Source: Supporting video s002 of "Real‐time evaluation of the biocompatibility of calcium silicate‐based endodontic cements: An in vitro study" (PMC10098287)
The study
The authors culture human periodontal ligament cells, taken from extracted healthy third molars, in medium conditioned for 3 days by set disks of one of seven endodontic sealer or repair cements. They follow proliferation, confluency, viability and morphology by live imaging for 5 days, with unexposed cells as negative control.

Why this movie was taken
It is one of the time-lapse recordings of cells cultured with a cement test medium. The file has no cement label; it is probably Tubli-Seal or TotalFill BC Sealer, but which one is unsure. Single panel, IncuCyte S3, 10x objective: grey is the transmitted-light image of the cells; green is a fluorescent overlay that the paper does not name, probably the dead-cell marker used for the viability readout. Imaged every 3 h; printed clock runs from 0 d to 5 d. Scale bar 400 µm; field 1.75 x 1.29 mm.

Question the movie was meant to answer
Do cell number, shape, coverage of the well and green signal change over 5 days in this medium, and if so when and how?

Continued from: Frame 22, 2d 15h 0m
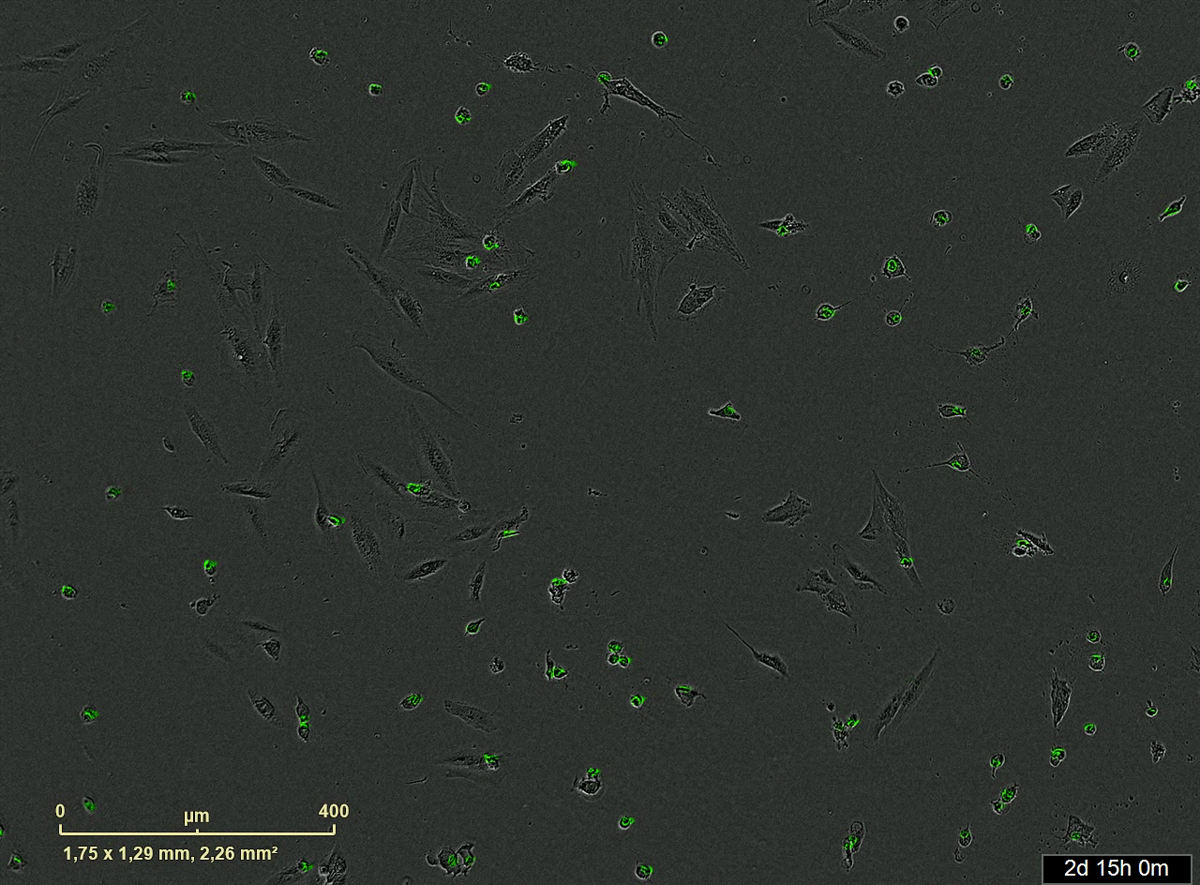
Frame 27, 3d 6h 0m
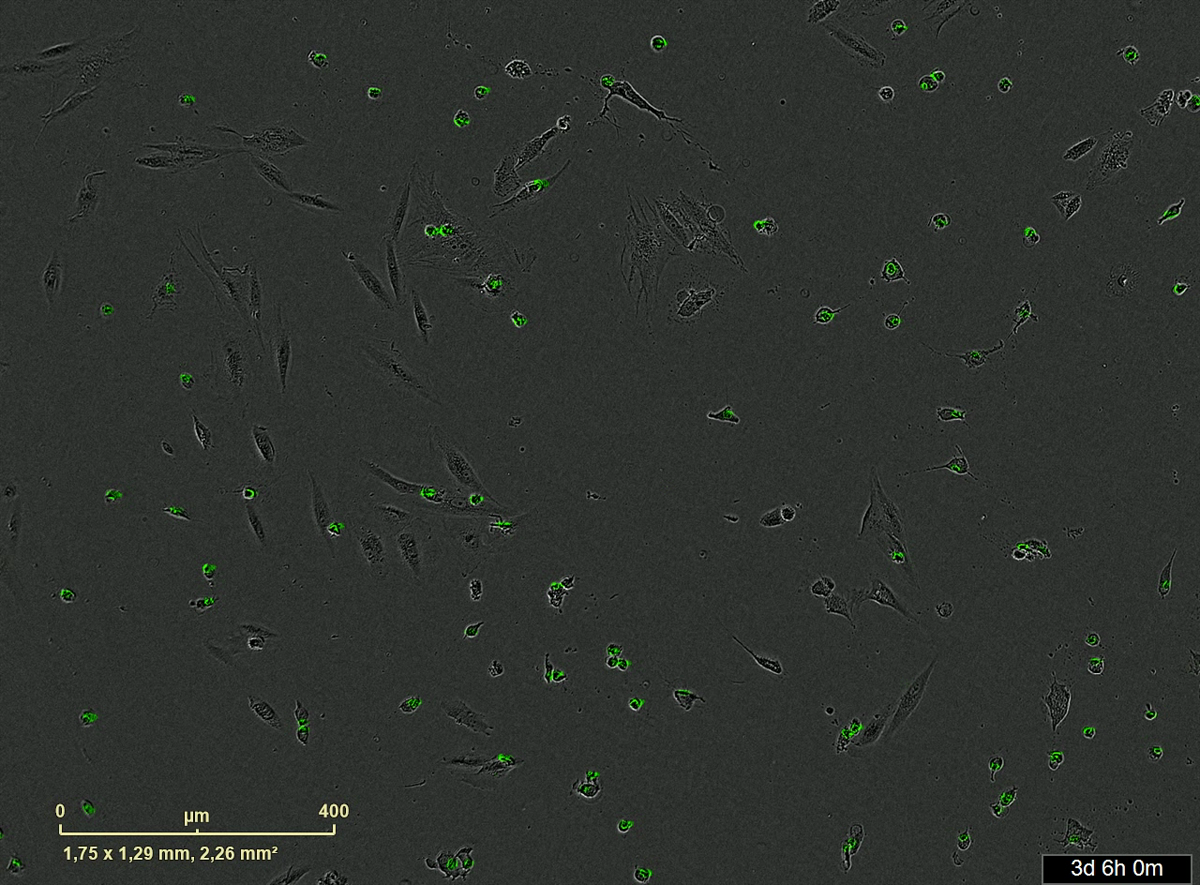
The culture keeps losing cells through the same slow sequence, and one cell shows its timing closely. A horizontal spindle in the left group rounds within 3 h, by 66 h, stays unlabelled through 72 h, carries a first faint signal at 75 h and is clearly positive by 78 h. Failed adhesion thus precedes probable membrane breach by about 6 to 12 h, which favours progressive injury over sudden lysis. A shrunken spindle beside it and a rounded cell at the top edge also become labelled, while the spiky cell near the top remains compact and negative.

New cells keep failing: a broad cell right of centre collapses into two bright-edged bodies between 75 and 78 h, too recent to distinguish blebbing or detachment from division. A spindle below the left group also compacts.

Survivors remain motile. Overlapping spindles in the upper-left group separate into individual cells, so this is not division. Two corpses shift about 50 µm to lie side by side over a broad living cell, consistent with carriage or engulfment. Survivors are not replacing the losses.

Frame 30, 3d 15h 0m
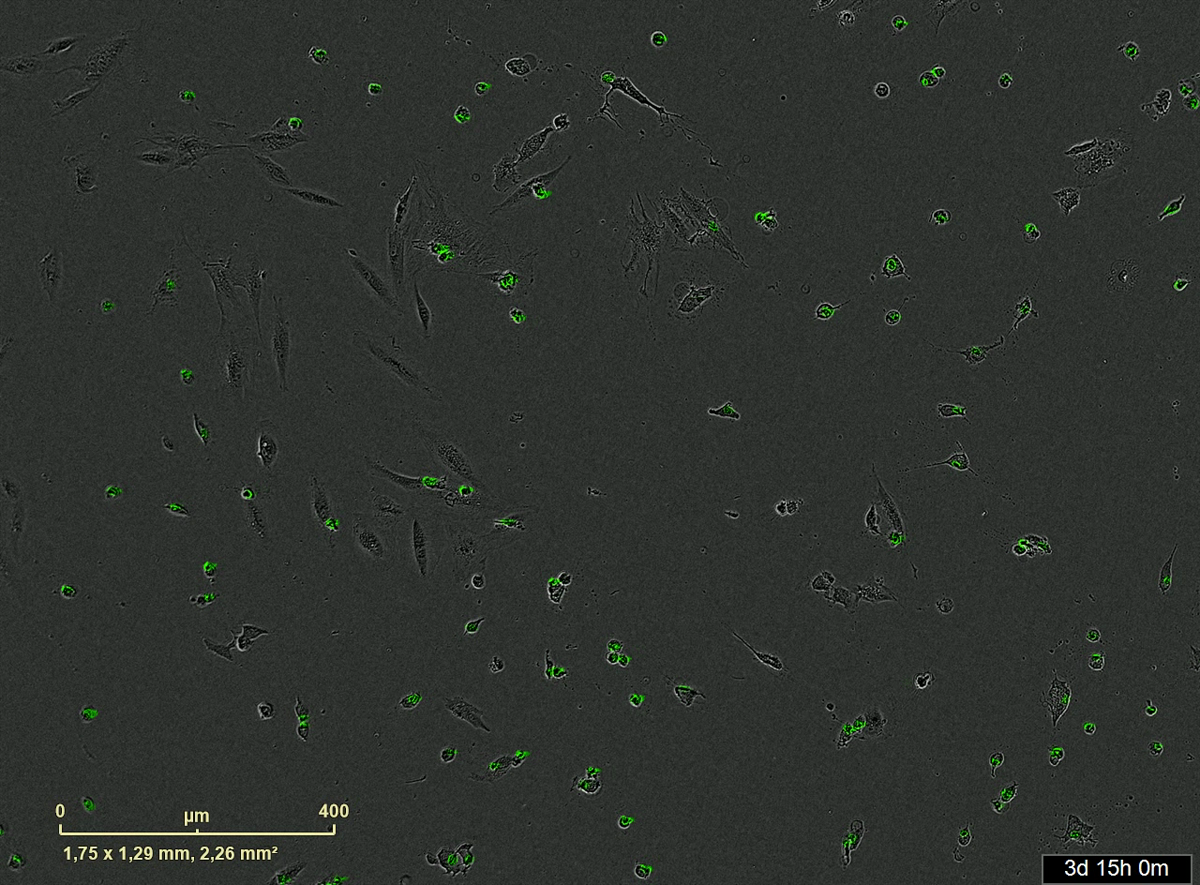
Contraction and death now reach cells that had stayed well spread, so the surviving minority is still losing ground. The long spindle at lower right holds its shape through 84 h, then disappears by 87 h, leaving a small rounded body nearby that may be its remains; abrupt loss of adhesion is likely. A spindle near the top edge has also rounded by 84 h, and a lower-left cell rounds by 81 h and stays unlabelled.

One cell in the spread group at upper centre modifies the earlier sequence: it shows signal from 81 h onward without rounding, while its neighbours' edges fray into spikes. Membrane breach may therefore not require prior detachment, although an adhering corpse cannot be excluded.

The two bodies right of centre have shrunk further and not respread in 9 h, favouring injury over division. Some left-group cells still migrate, and one broad cell narrows into a spindle, but I see no convincing division.

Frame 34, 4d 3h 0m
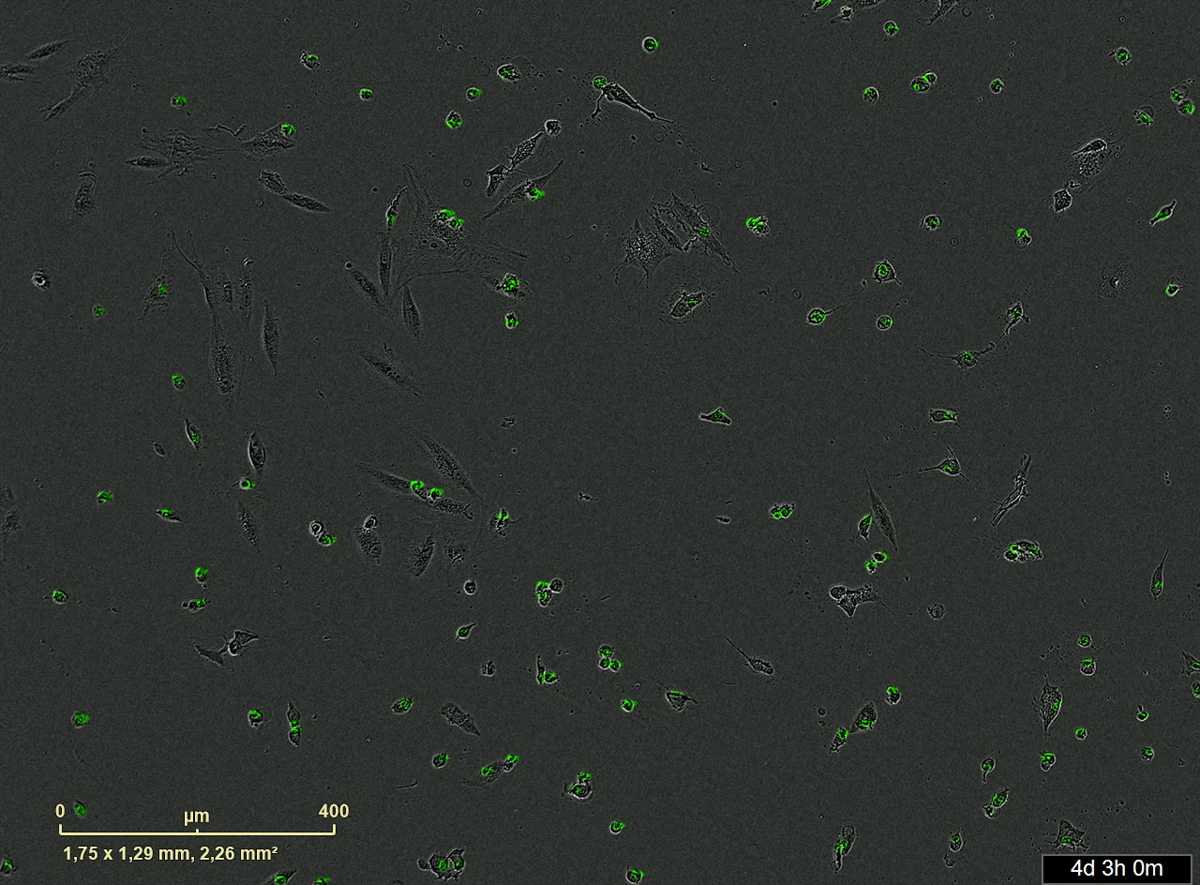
Cells that had already contracted keep losing membrane integrity, while a few survivors still remodel. The two bodies right of centre show first signal near 93 h and are clearly positive by 96 h, some 12 to 18 h after their parent cell collapsed. This further disfavors division and fits the lag of many hours seen in cells lost earlier. Several other compact cells, near the top edge and at lower left, also become labelled.

New failures continue: a far-left spindle rounds by 96 h, and a left-group spindle carrying a corpse retracts to a round body beside it by 99 h. Neither is labelled yet. The frayed, spiky cell at the left of the upper-centre group broadens again by 96 h, so its retraction was partly reversible. The broad cell beneath the paired corpses extends long processes, and some left-group cells still elongate. I see no convincing division, so coverage stays low.

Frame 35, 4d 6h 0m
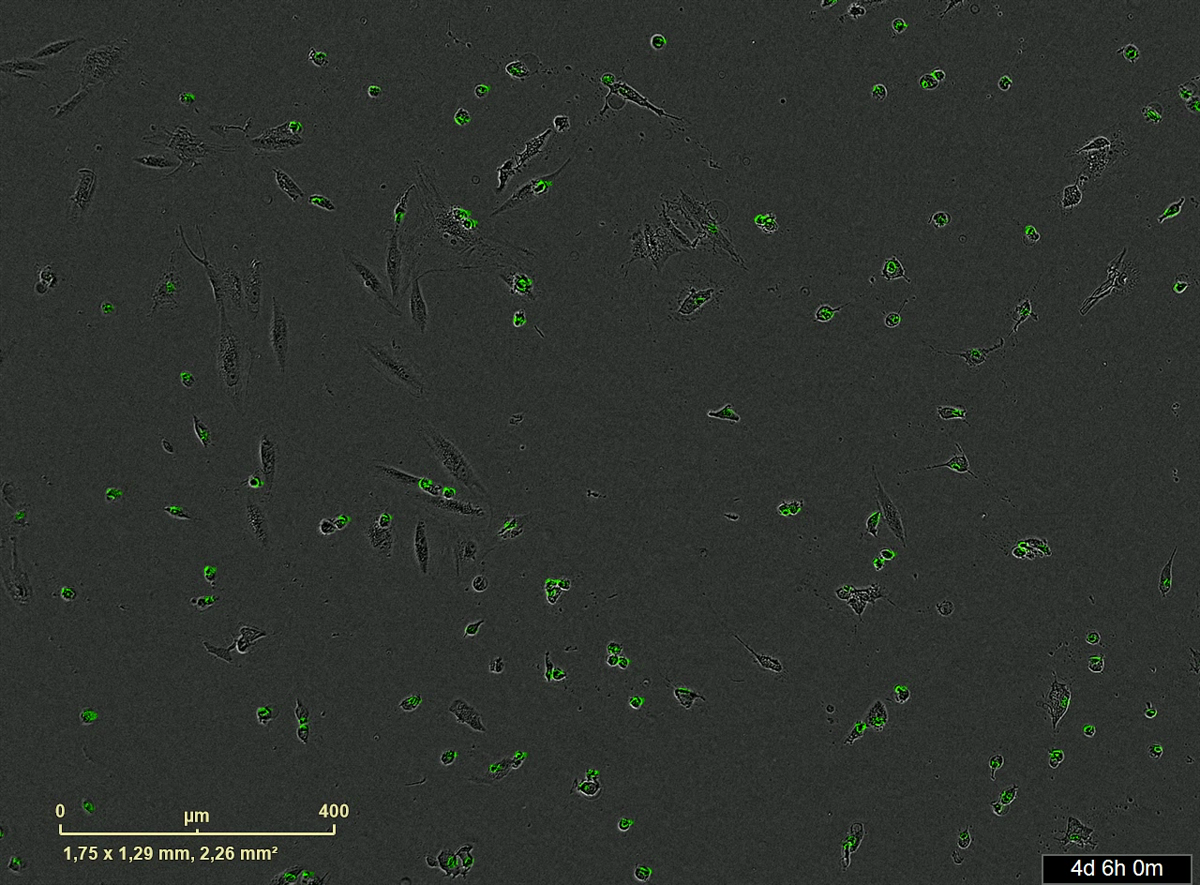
Survivors still adhere and remodel, but membrane failure has now reached a cell that was spread only 3 h ago. The lower-right spindle of an end-to-end pair in the upper-left group shortens and becomes labelled without a rounded phase. If the marker reports membrane breach, collapse and breach can occur almost together, so the lag of many hours is not universal. A round body atop a lower left-group cell also turns positive while that cell stays spread, fitting an attached corpse. The recently retracted body below the left group remains unlabelled.

Nearby, a small, shrunken cell extends thin processes, another narrows into a spindle, and one lengthens at both ends, so some actin-driven adhesion persists. At right, a ragged, elongated body shifts by over 300 µm, as it had done in the interval before. It is far too fast for fibroblast crawling and was never a spread cell at either site, so it is probably a detached cell or strand drifting in the medium, not a new loss of adhesion here. I see no convincing division, and coverage stays low.

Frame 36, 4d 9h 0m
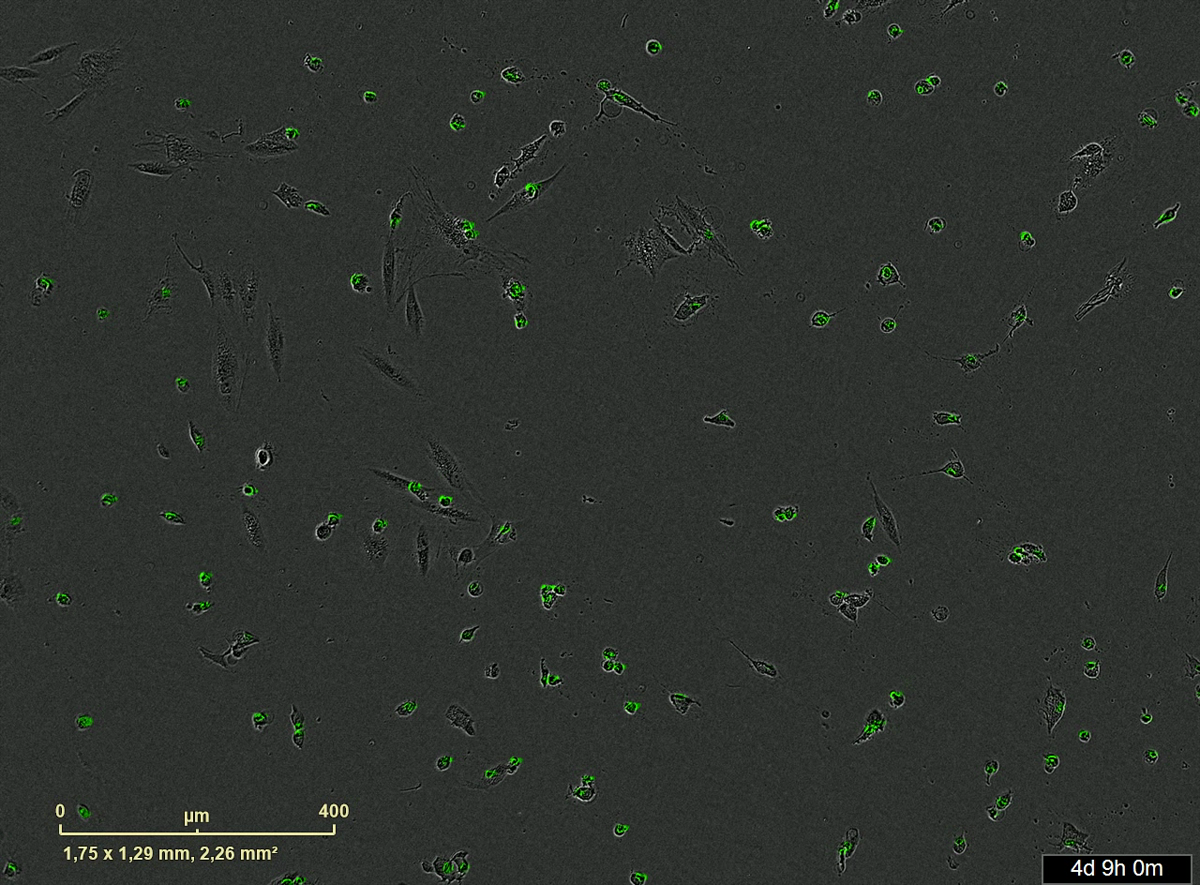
Membrane failure is again overtaking cells that looked well spread, so even the surviving left group is still being lost. A dense spindle between its two clusters collapses within 3 h into a positive round body with a small bleb. This is a second case of adhesion loss and probable membrane breach falling within one imaging interval, perhaps because long-stressed cells have little reserve.

The slower route continues as well. The far-left spindle that rounded by 96 h is now labelled, about 9 h later, and a frayed cell right of centre has drawn into lobes, one of them positive. Lower in the left group, a spindle beside a corpse has become a bright-edged round cell without signal. Mitosis is possible, but similar cells have mostly died. A small cell that had sent out thin processes contracts again, so its recovery was brief.

Some survivors still work: a corpse-bearing spindle near the top of the group lengthens. I see no clear division.

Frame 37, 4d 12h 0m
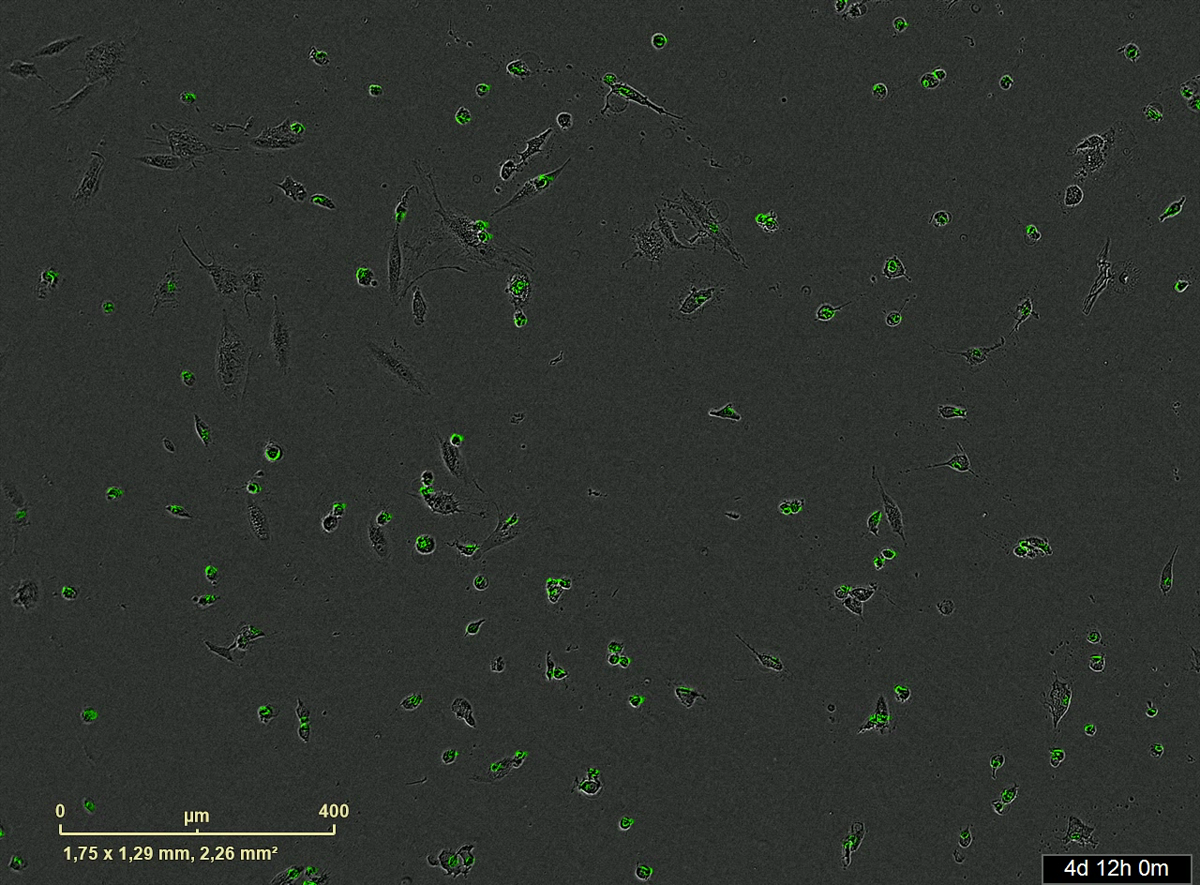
The left group, the last sizeable reserve of spread cells, is now failing quickly. In its lower cluster, a vertical spindle is replaced within 3 h by a positive round body, and a small cell beside it shrinks and becomes labelled. These look like further cases of adhesion loss and probable membrane breach falling in one imaging interval. A bright-edged round cell nearby, unlabelled 3 h ago, is now positive and still single, which favours injury over mitosis.

Others are at the earlier, contractile stage. Where two corpse-bearing spindles lay, there is now one shortened, spiky cell and an unlabelled round body, probably the second cell. In the upper cluster, slender neighbours pull in to ragged bodies with thin processes, and another cell shortens away from its curved tail, which stays on the plastic.

A few cells still hold broad adhesions, and the one beside the shrunken cell spreads further. I see no clear division.

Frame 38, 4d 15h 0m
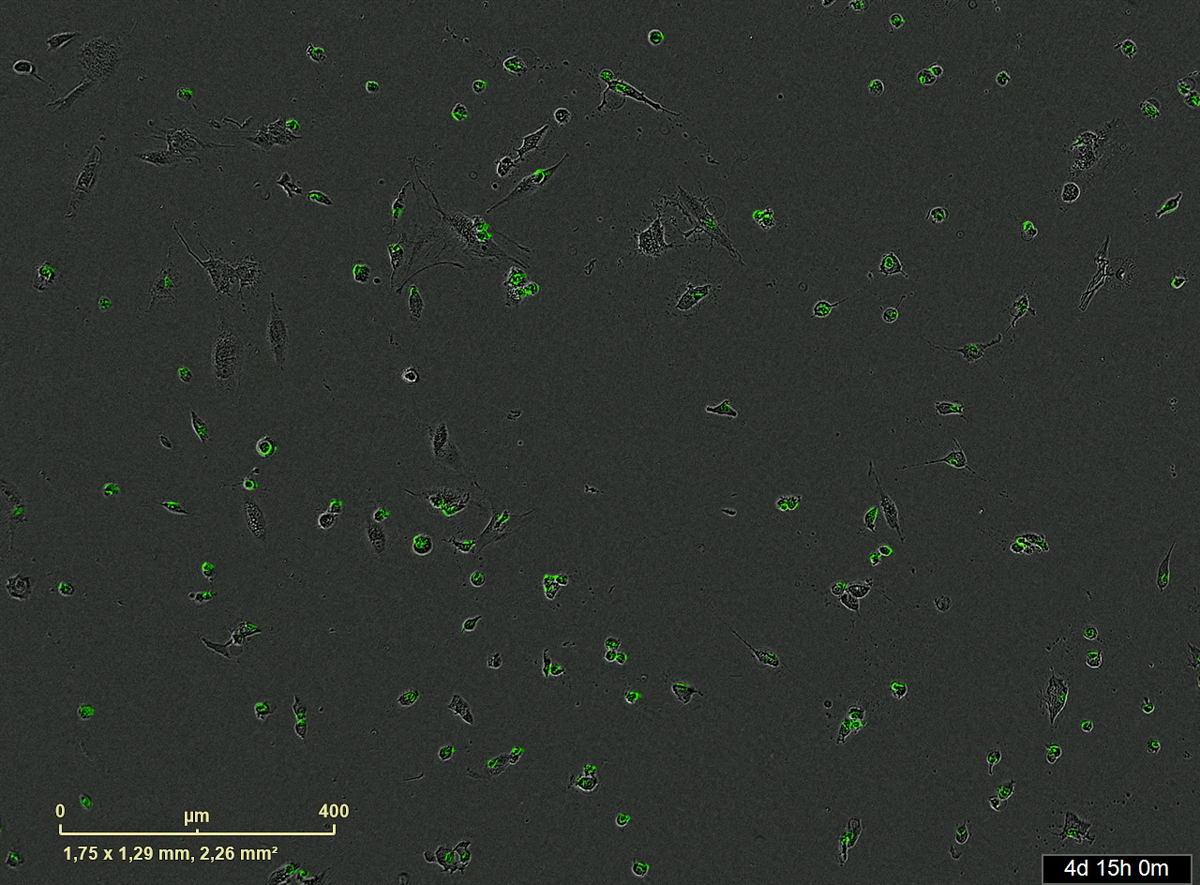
The left group keeps failing by both routes, while a few neighbours still adhere. In its lower part, a long, well-spread spindle pulls in within 3 h to a bright-edged round cell without signal. This could be mitosis, but no daughters are visible and most similar cells have died. In the upper cluster, the slender spindle below a corpse shortens and becomes labelled in one interval, and a small oval neighbour turns positive while keeping its shape, so probable membrane breach again does not require rounding. At the far upper-left corner, a spiky cell contracts to a compact body with a trailing process. At upper right, a ragged cell loses its bright edge as it becomes labelled, so its flatter outline is not a recovery.

Some survivors still remodel: one upper-left spindle and one upper-centre cell lengthen. A lower-cluster cell has shifted and no longer carries the corpse at its tip, so that corpse was probably only attached, not engulfed. I see no clear division.

